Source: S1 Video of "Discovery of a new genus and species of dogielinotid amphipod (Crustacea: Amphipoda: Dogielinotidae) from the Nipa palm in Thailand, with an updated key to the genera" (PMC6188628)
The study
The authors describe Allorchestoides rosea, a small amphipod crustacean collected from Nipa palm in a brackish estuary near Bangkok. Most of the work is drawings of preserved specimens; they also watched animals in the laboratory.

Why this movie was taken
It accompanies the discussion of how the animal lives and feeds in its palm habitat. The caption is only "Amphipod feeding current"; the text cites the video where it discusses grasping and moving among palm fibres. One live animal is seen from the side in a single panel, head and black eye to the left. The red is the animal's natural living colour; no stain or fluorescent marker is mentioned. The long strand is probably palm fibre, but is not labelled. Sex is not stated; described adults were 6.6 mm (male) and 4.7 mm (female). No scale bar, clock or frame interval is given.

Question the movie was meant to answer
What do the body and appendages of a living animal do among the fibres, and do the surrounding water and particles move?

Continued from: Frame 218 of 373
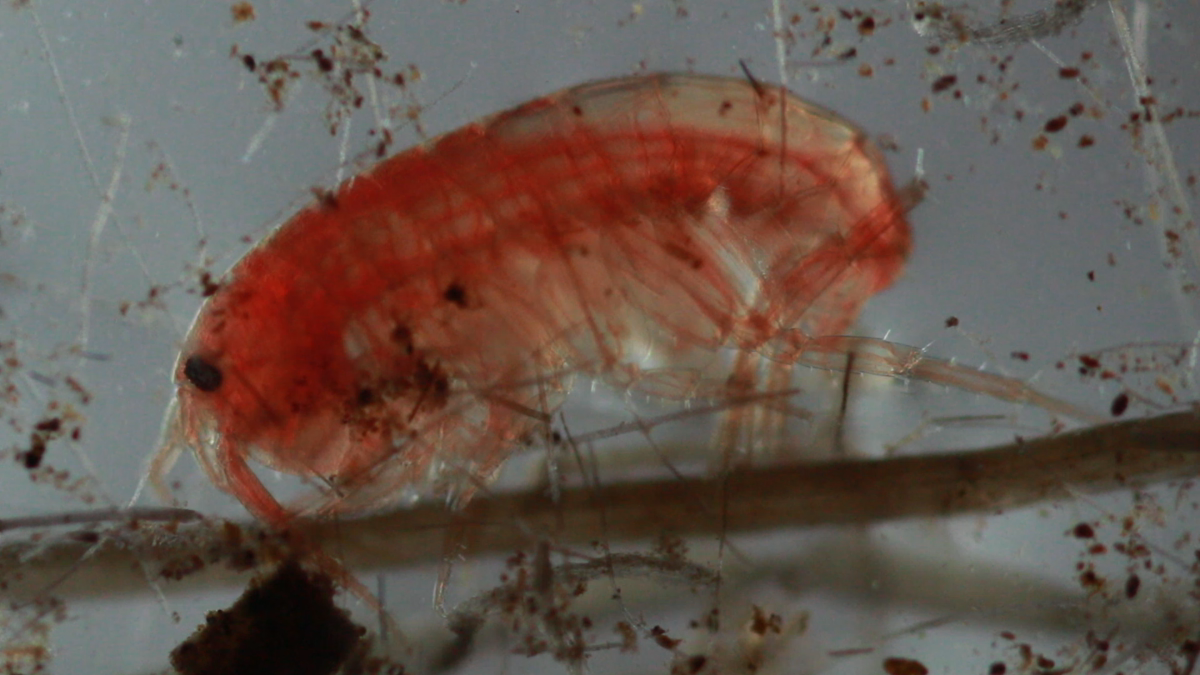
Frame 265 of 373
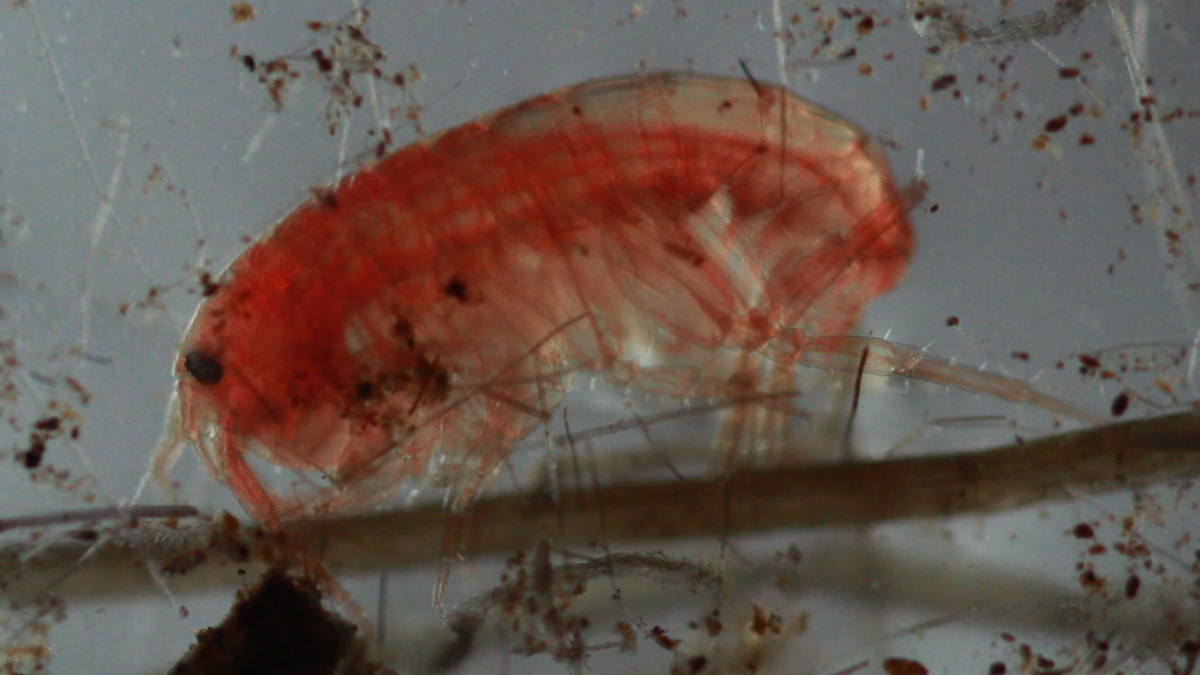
The amphipod's outflow now shows its turn around the curled rear body. A dark speck emerges just behind the hind leg bases, travels backward beneath the rear body, then curves upward along its hind edge, slowing as it goes. Sinking cannot produce that path, and the speck a short distance below stays fixed, so a local stream must carry it. The pleopods probably discharge backward and the curled abdomen helps turn part of the wake dorsally, which would explain the dorsal drift noted earlier. Whether this speck passed through the ventral channel is not visible.

Meanwhile the front of the body keeps lifting. The head and the coxal clumps rise together while the rear back stays in place. The probable second antenna steepens a little more, and the dark block beside its tip shifts with it; which moves the other cannot be told.

The upright fibre behind the hind legs leans farther backward in one short step while the legs hold, fitting the same push. At the intake, the fine fibre still fades and returns at a similar slant, as if rocked by the strokes. Late on, a tiny speck shows between the antennae and the front limbs but barely moves, and no limb takes it, so feeding remains unseen.

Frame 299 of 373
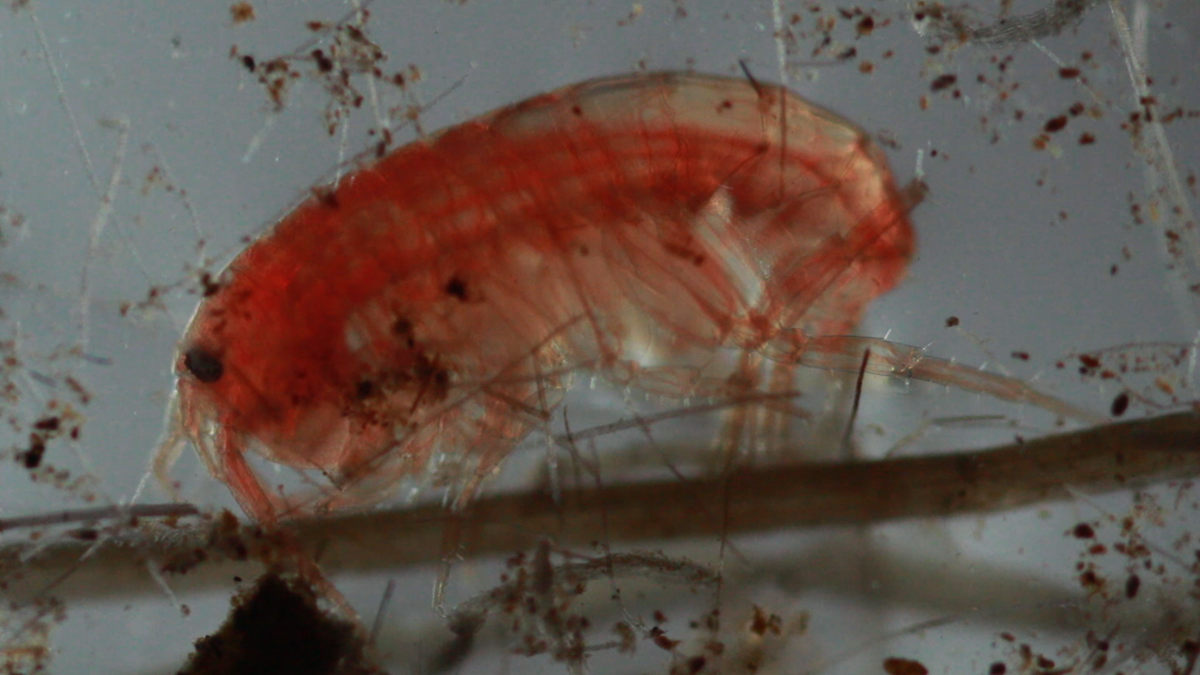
The amphipod keeps its pump running at the same two sites while its grip holds, so this interval mostly shows steady, sustained ventilation. Between the planted hind legs, the pale band widens, is crossed by reddish tissue, then opens again, and the patch at the lower margin also changes, as expected if pleopods keep swinging behind the leg bases.

The fine fibre across the body margin at the intake gives the clearest sign of force: its upper part fades and returns, again and again, in the same rhythm as the band, while the neighbouring legs barely move. A fibre caught at one end and flexed by pulsing flow would do this. Late on, a blurred dark particle appears at the strand below the mid-body and then slightly higher, perhaps drawn in, but its path is short.

The head's slow lift weakens to a small further rise. Below it, the dark block and the fibre beside it tilt with no limb clearly pushing them. The mouthparts show no feeding stroke.

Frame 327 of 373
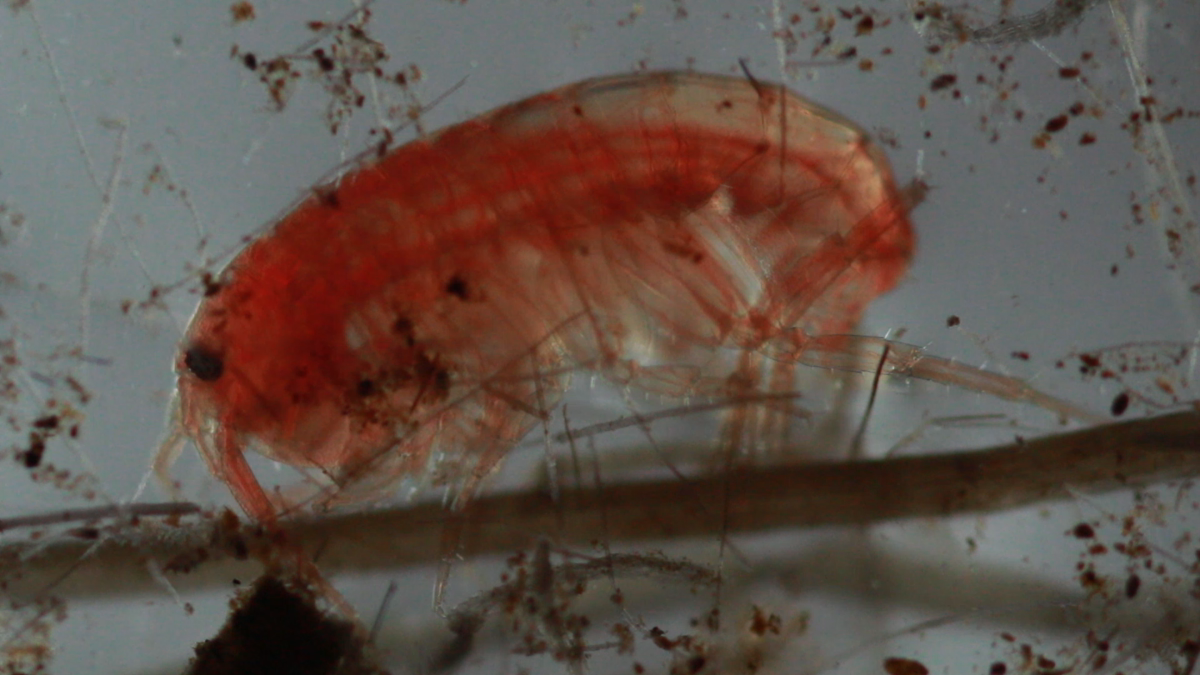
The amphipod keeps up its rear outflow, and the upright fibre behind the hind legs now works almost like a flow vane. Its upper end swings backward, mostly midway through the interval, while its lower end near the strand moves less than half as far, so it mainly pivots rather than drifts. It also trembles in roughly the rhythm of the pleopod flicker. The simplest reading is that the lower end is snagged while the pulsing pleopod wake pushes the freer part. The stretched hind leg crossing it holds still, so a kick is unlikely, and sinking alone would not favour a backward swing.

Inside the ventral channel, the pale band between the planted hind legs alternately broadens and is crossed by reddish tissue, while the bright patch at the lower margin brightens and dims. Both fit pleopods beating without a visible pause. A blurred particle shows briefly between strand and mid-body, but its path cannot be followed, so it adds little to the case for intake. The antennae and mouthparts show no clear feeding stroke.

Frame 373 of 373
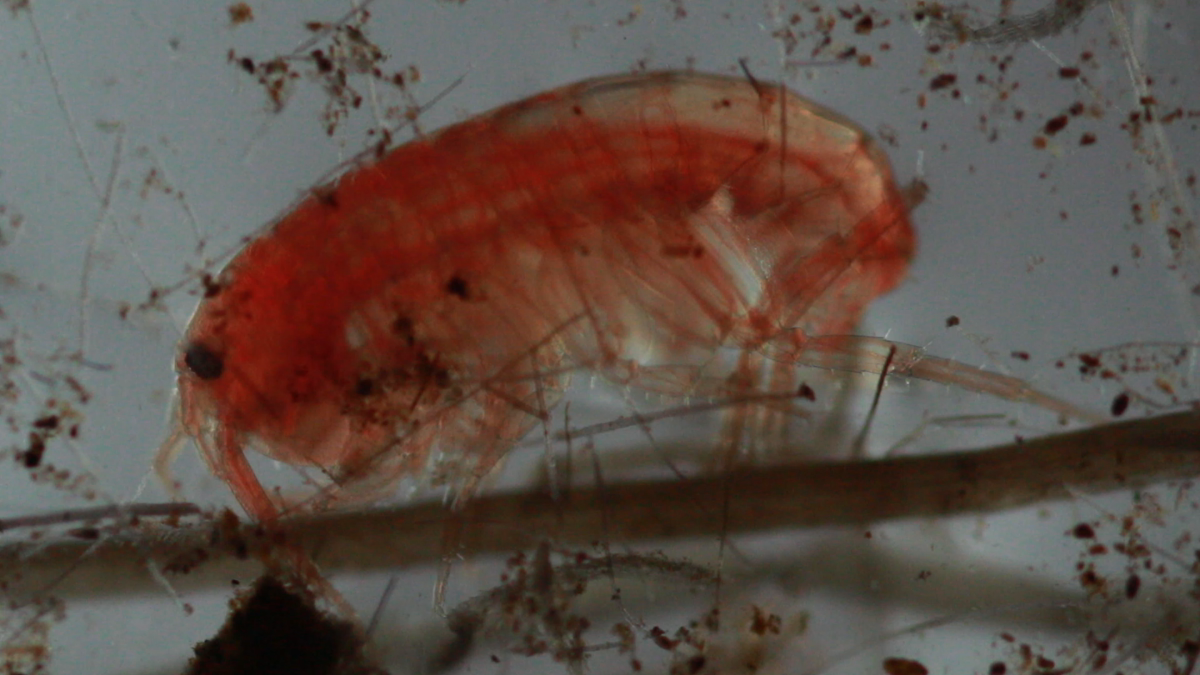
The amphipod ends the movie still clinging and pumping. Between the planted hind legs, the pale band keeps narrowing and reopening, and the bright patch at the lower margin brightens and dims, consistent with continued pleopod beating. The fibre behind the hind legs leans slightly farther at first, then holds, as if near the limit its snagged end allows.

A small rod over the hind leg bases turns from tilted to nearly level while the legs stay still, so it is probably loosely held debris stirred by local flow. In the last few frames a dark speck appears under the body in front of the hind legs and shoots backward between them, covering roughly a tenth of the body's length in five frames. That is the outflow near its source, faster than the specks farther out.

Across the movie, a braced animal sustains local flow, with probable intake at mid-body and clearer outflow behind. That supports gill ventilation. A feeding role, as the caption proposes, remains possible, but no particle was seen reaching the mouthparts. The clumps over the coxae rose with the lifting front body, so they belong to the animal or stick to it; gut contents and adhering detritus remain unseparated.

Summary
The amphipod clings to the strand while its pleopods, probably, drive water through the ventral channel beneath its body. In amphipods generally such a current crosses the gills and may also serve filter-feeding (PMC4407961). The tissue between the planted hind legs flickers rhythmically through the whole movie, about every 2.3 frames, with no visible pause. Specks leave from behind the hind leg bases and fan backward, dorsally and downward, slowing to about a third of their speed as they spread; one curves up behind the abdomen by frame 265. Part of this water returns: below the strand, specks turn forward and rise toward the mid-body (for example 114–139), and above the animal some drift forward over the back. Material is drawn in at mid-body at 64–171; some snags on a fine fibre there, then is swept off (by 119 and 192). A fibre behind the hind legs is carried backward from about 140, then leans farther, stepping at 228–236 and 313–321.

The front of the body moves too. The probable second antenna swings downward mostly between 24 and 77, together with the dark debris block. The head then rises slowly, mostly between 77 and 265, by about 4% of body length in all, while the rear stays nearly in place. The coxal clumps rise with it, so they belong to or adhere to the animal; gut contents and attached detritus remain possible.

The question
Mostly answered for the water, partly for the limbs. The animal holds on with its legs while its front body lifts and an antenna swings. Surrounding water and particles clearly move, out behind and back toward the mid-body, while other debris stays put. Pleopods are the likely pump: the flicker between the legs, the flutter of the fine fibre at the intake and the tremor of the fibre in the wake share nearly one rhythm. Feeding is not shown: no particle was seen reaching the mouthparts, and no gnathopod was seen grasping food. The caption's "feeding current" is therefore possible, but ventilation is better supported. The rhythm lies so close to the sampling limit that the true beat may be faster, and without a clock or scale neither beat rate nor flow speed can be given in real units.

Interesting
1. The antenna steepens and the block tilts first, and most of the head lift follows. The amphipod may be probing or pushing the block before repositioning. The movements are clear; cause and purpose are guesses. Close-up filming with the block removed or replaced by clean and food-coated pieces would test this.

2. Part of the outflow recirculates toward the intake. Among fibres this could bring the same detritus past the underside repeatedly, helping feeding, or make the animal re-breathe used water. The return flow is clear in this view; its effect is a guess. Dye and oxygen mapping around animals in open water and among fibres would separate these.

3. Particles snag briefly at the intake, on a stray fibre lying across the underside, and are then swept off. The animal's own setae may strain particles too, but that is not visible. Fluorescent food particles, faster filming and gut inspection, with and without such fibres, would separate feeding from fouling.

4. A translucent zone lies above the pigmented tissue along the rear back throughout. It could be unpigmented tissue, a haemolymph space around the heart, or cuticle separating before a moult. I am unsure which. Focusing through the back for a heartbeat, following individuals through moulting, and sectioning would distinguish these.

